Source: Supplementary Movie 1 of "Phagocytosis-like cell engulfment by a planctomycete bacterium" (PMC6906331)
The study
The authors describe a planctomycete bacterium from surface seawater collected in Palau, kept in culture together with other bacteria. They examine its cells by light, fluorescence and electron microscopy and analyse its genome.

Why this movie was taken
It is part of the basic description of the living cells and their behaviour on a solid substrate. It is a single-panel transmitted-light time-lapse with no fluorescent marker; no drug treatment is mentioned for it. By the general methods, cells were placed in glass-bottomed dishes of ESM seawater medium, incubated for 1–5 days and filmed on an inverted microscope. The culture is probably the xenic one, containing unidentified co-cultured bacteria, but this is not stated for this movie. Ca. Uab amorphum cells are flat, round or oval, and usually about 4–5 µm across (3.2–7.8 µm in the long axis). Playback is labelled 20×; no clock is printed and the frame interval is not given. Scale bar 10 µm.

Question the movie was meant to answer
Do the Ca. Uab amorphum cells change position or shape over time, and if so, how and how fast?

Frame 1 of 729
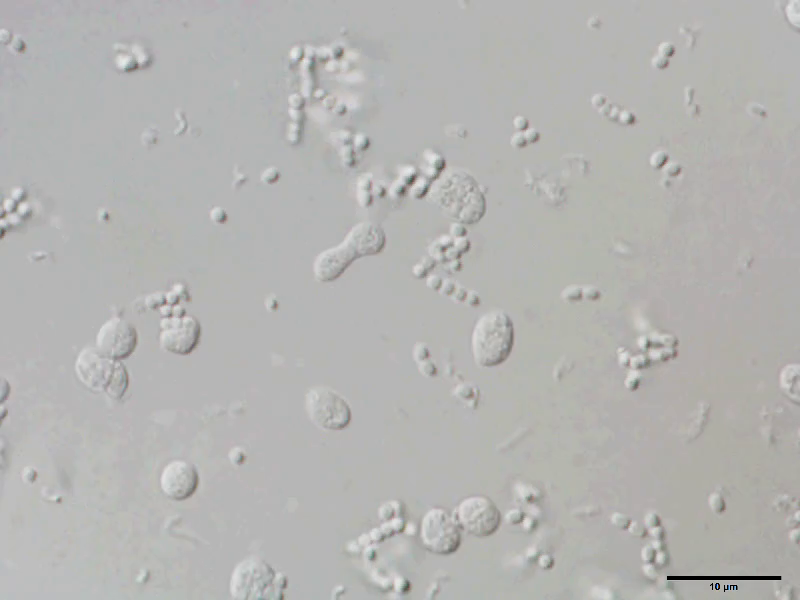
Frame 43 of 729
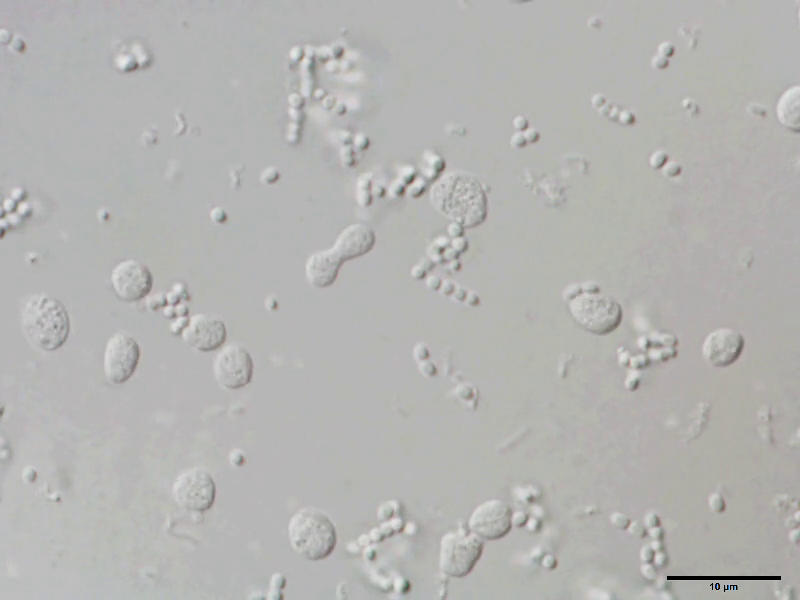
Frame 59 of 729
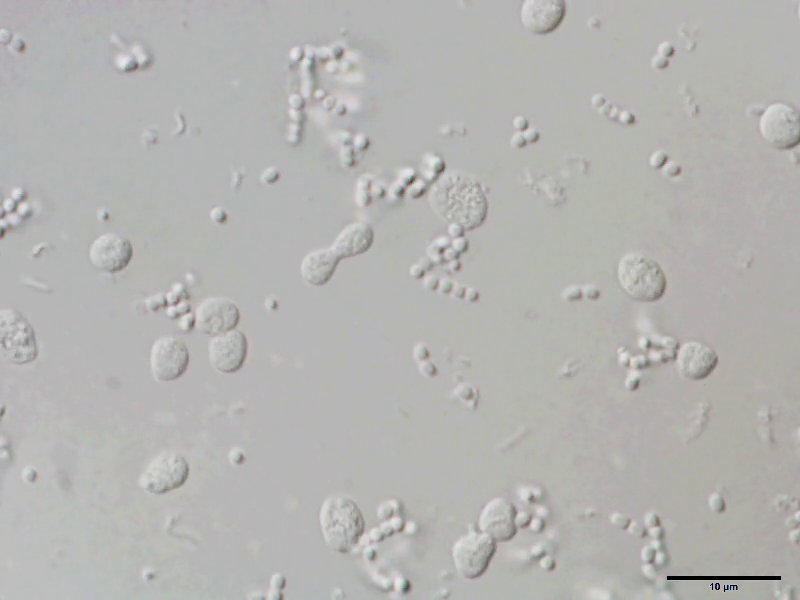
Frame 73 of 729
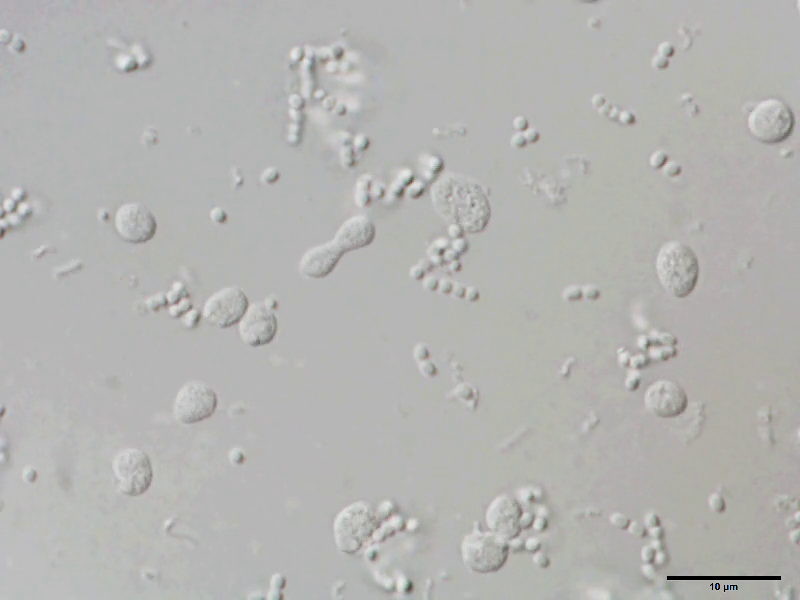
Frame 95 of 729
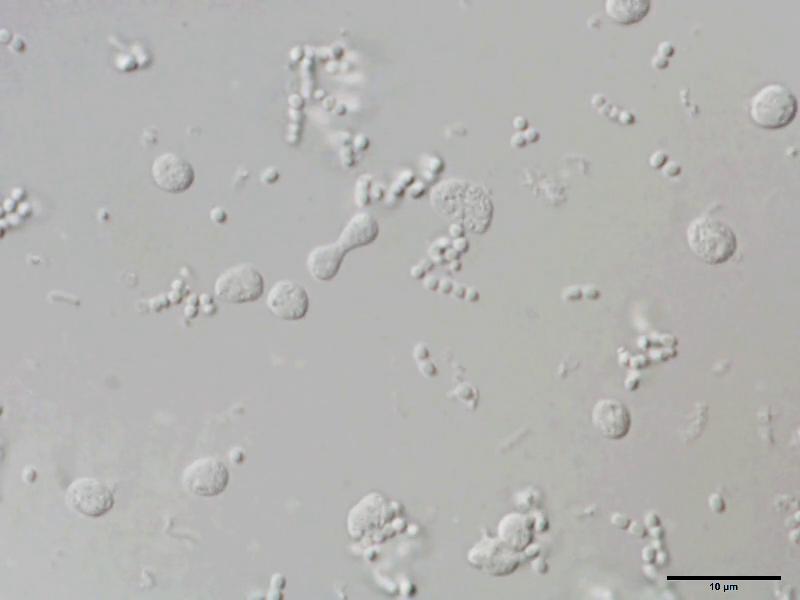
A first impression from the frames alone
A nearly divided dumbbell seems to draw one lobe back and become one large cell, so late constriction may be reversible. Seen: a two-lobed cell narrows to a slim neck (about 95-147) that stays joined. Its outer lobe becomes finger-like and blurs (167-177) and is no longer visible by about 191. One large oval cell later leaves the cluster (265-291). Inference: if one lobe flowed back into the other, the neck was still open to cytoplasm and envelope, with no completed septum. In most bacteria late constriction is effectively one-way. The outer lobe apparently lost its grip on the glass first, which would make division depend on both ends pulling. Crowding hides the key moment, so the lobe may instead have separated out of focus.

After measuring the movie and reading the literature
A nearly divided bacterium seems to merge back
In one cell of this movie, a crawling bacterium narrows into two lobes as if dividing, but one lobe comes off the glass, stays attached, shrinks towards the other and disappears, and a single full-sized cell later crawls away.

What cannot be tested here comes first: no membrane or DNA marker shows whether the neck was open, no focus series shows the lifted lobe, and nothing tests whether loss of grip causes the reversal. This is one cell, and 1 of 12 dumbbells followed.

The first reader saw a dumbbell-shaped cell that seemed to take back one half. The pixels bear out the sequence. The neck thins from about 1.5 um at frame 1 to about 0.66 at 131, then stays at 0.55-0.66 to 161, near the blur limit. At about 161-163 the right lobe seats against cocci. The left lobe narrows to a bright finger, lifts out of focus while attached, shortens and is gone by about 191. No blurred body is seen leaving to 217. There is no splice and almost no drift.

One cell continues through the clump, overlapping a ragged neighbour at 205-239, and leaves as the oval of 291. It stays single until it exits near 480. Its footprint on usable outlines, 18.0-20.9 um2, matches the dumbbell (18.8-19.7) and is nearly twice one lobe (10.2) or a fresh daughter (11.4). That favours take-back over loss of a lobe. But flattening changes area, and the area just after the lobe vanished could not be measured; by eye the cell was still compact then.

Was it a division? The ragged neighbour becomes the same shape, draws a thread and separates at about 363-367. In Movie 4, 10 of 10 dumbbells separated. So the shape normally leads to two cells. The dumbbell exists at frame 1, however, so a merely stretched cell remains possible. The neck also stalled before the lobe lifted, so detachment may follow a stalled division and not cause its failure.

The source paper states only binary fission and changing shape; Fig. 1a includes a dumbbell without comment. The nearest paper, on the same organism, shows that it needs a surface to pull itself apart and mentions no failure in its text. In Dictyostelium on a non-adhesive coating, 55 of 55 cells furrowed and re-fused. What is left as new is a single bacterial case of a known kind.

The claim should stay narrow: in this cell, at the thick-neck stage before a long thread, an apparent division went back. Dyes, z-stacks and photobleaching of one lobe on weakly adhesive glass would settle it.

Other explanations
Rivals a, c and d are alternatives to retraction; b accepts retraction and disputes division.
(a) The lobe separated out of focus and floated away: it is attached to 187 and no blurred body is seen leaving, and the later footprint is twice one lobe. But a cell high above focus could be missed, flattening changes area, and the cell looks compact at 191-203. 0.12.
(b) A non-dividing motile cell stretched between two grips that recoiled: the dumbbell exists at frame 1, so its origin is unseen, and the neck stalls. Against: near-equal lobes and steady thinning like the dumbbells that divide (11 of the 11 others followed). 0.2.
(c) Sisters already sealed and then re-fused, or one engulfed the other: the neck looks continuous to 175, but a closed membrane inside a half-micrometre neck cannot be seen. 0.05.
(d) The 291 cell is another cell, or gained area from the ragged cell or from engulfed cocci: tracing is continuous except for overlap at 205-239, and the ragged cell still gives two daughters. 0.03.
(e) Focus or splice artefact: neighbours stay sharp, no splice. Below 0.01.

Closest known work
Nearest, PMC11481906 (opened; its supplementary movies not seen): same organism and a relative. Cells need a surface to generate the force for division; poles crawl apart to a thread that breaks; most canonical division genes lacking. Same: the normal route and surface dependence. Left as new: one apparent failure and take-back of a lobe, which its text does not mention.
PMC5735089 (opened): Dictyostelium on non-adhesive coating furrows, fails abscission and re-fuses in 55 of 55 cells. Same: late division reverses without adhesion. Differs: a eukaryote, whole cells detached by treatment.
PMC6906331 (opened): source paper.
Abstracts only: PMC6702736 (detached human fibroblasts, furrow regression) and PMC7374626 (Acanthamoeba, adhesion-dependent stretchy cytokinesis); PMC7434903 and PMC5123018 (FtsZ-independent L-form division), a check.

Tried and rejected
Measurements against or not usable: retraction was absent in 10 of 10 Movie 4 dumbbells. The neck width is flat (0.55-0.66 um) from 131 to 161, so thinning stopped before the lobe lifted; lobe separation only went from ~4.0 to ~5.1 um and scatters at 155-167. Dumbbell area appears to fall from 17.8 to 14.6 um2 over 67-121 because the mask clips the right lobe, and lobe-only values follow. Outlines at 297-307 and 375 (22.9-24.6) include a coccus; 277-281 merged with the cluster; in a check the fits at 277-301, 179, 187, 367, 371 and the ragged cell were clipped by the mask, so no area exists for the moment of merging or for the control before division. The first outlines merged with cocci or were cut. The blob tracker was cut by its box. Movie 3 could not be scored. Real time per frame was not derived. Searches 25, 30, 33, 34 found no bacterial reversal.

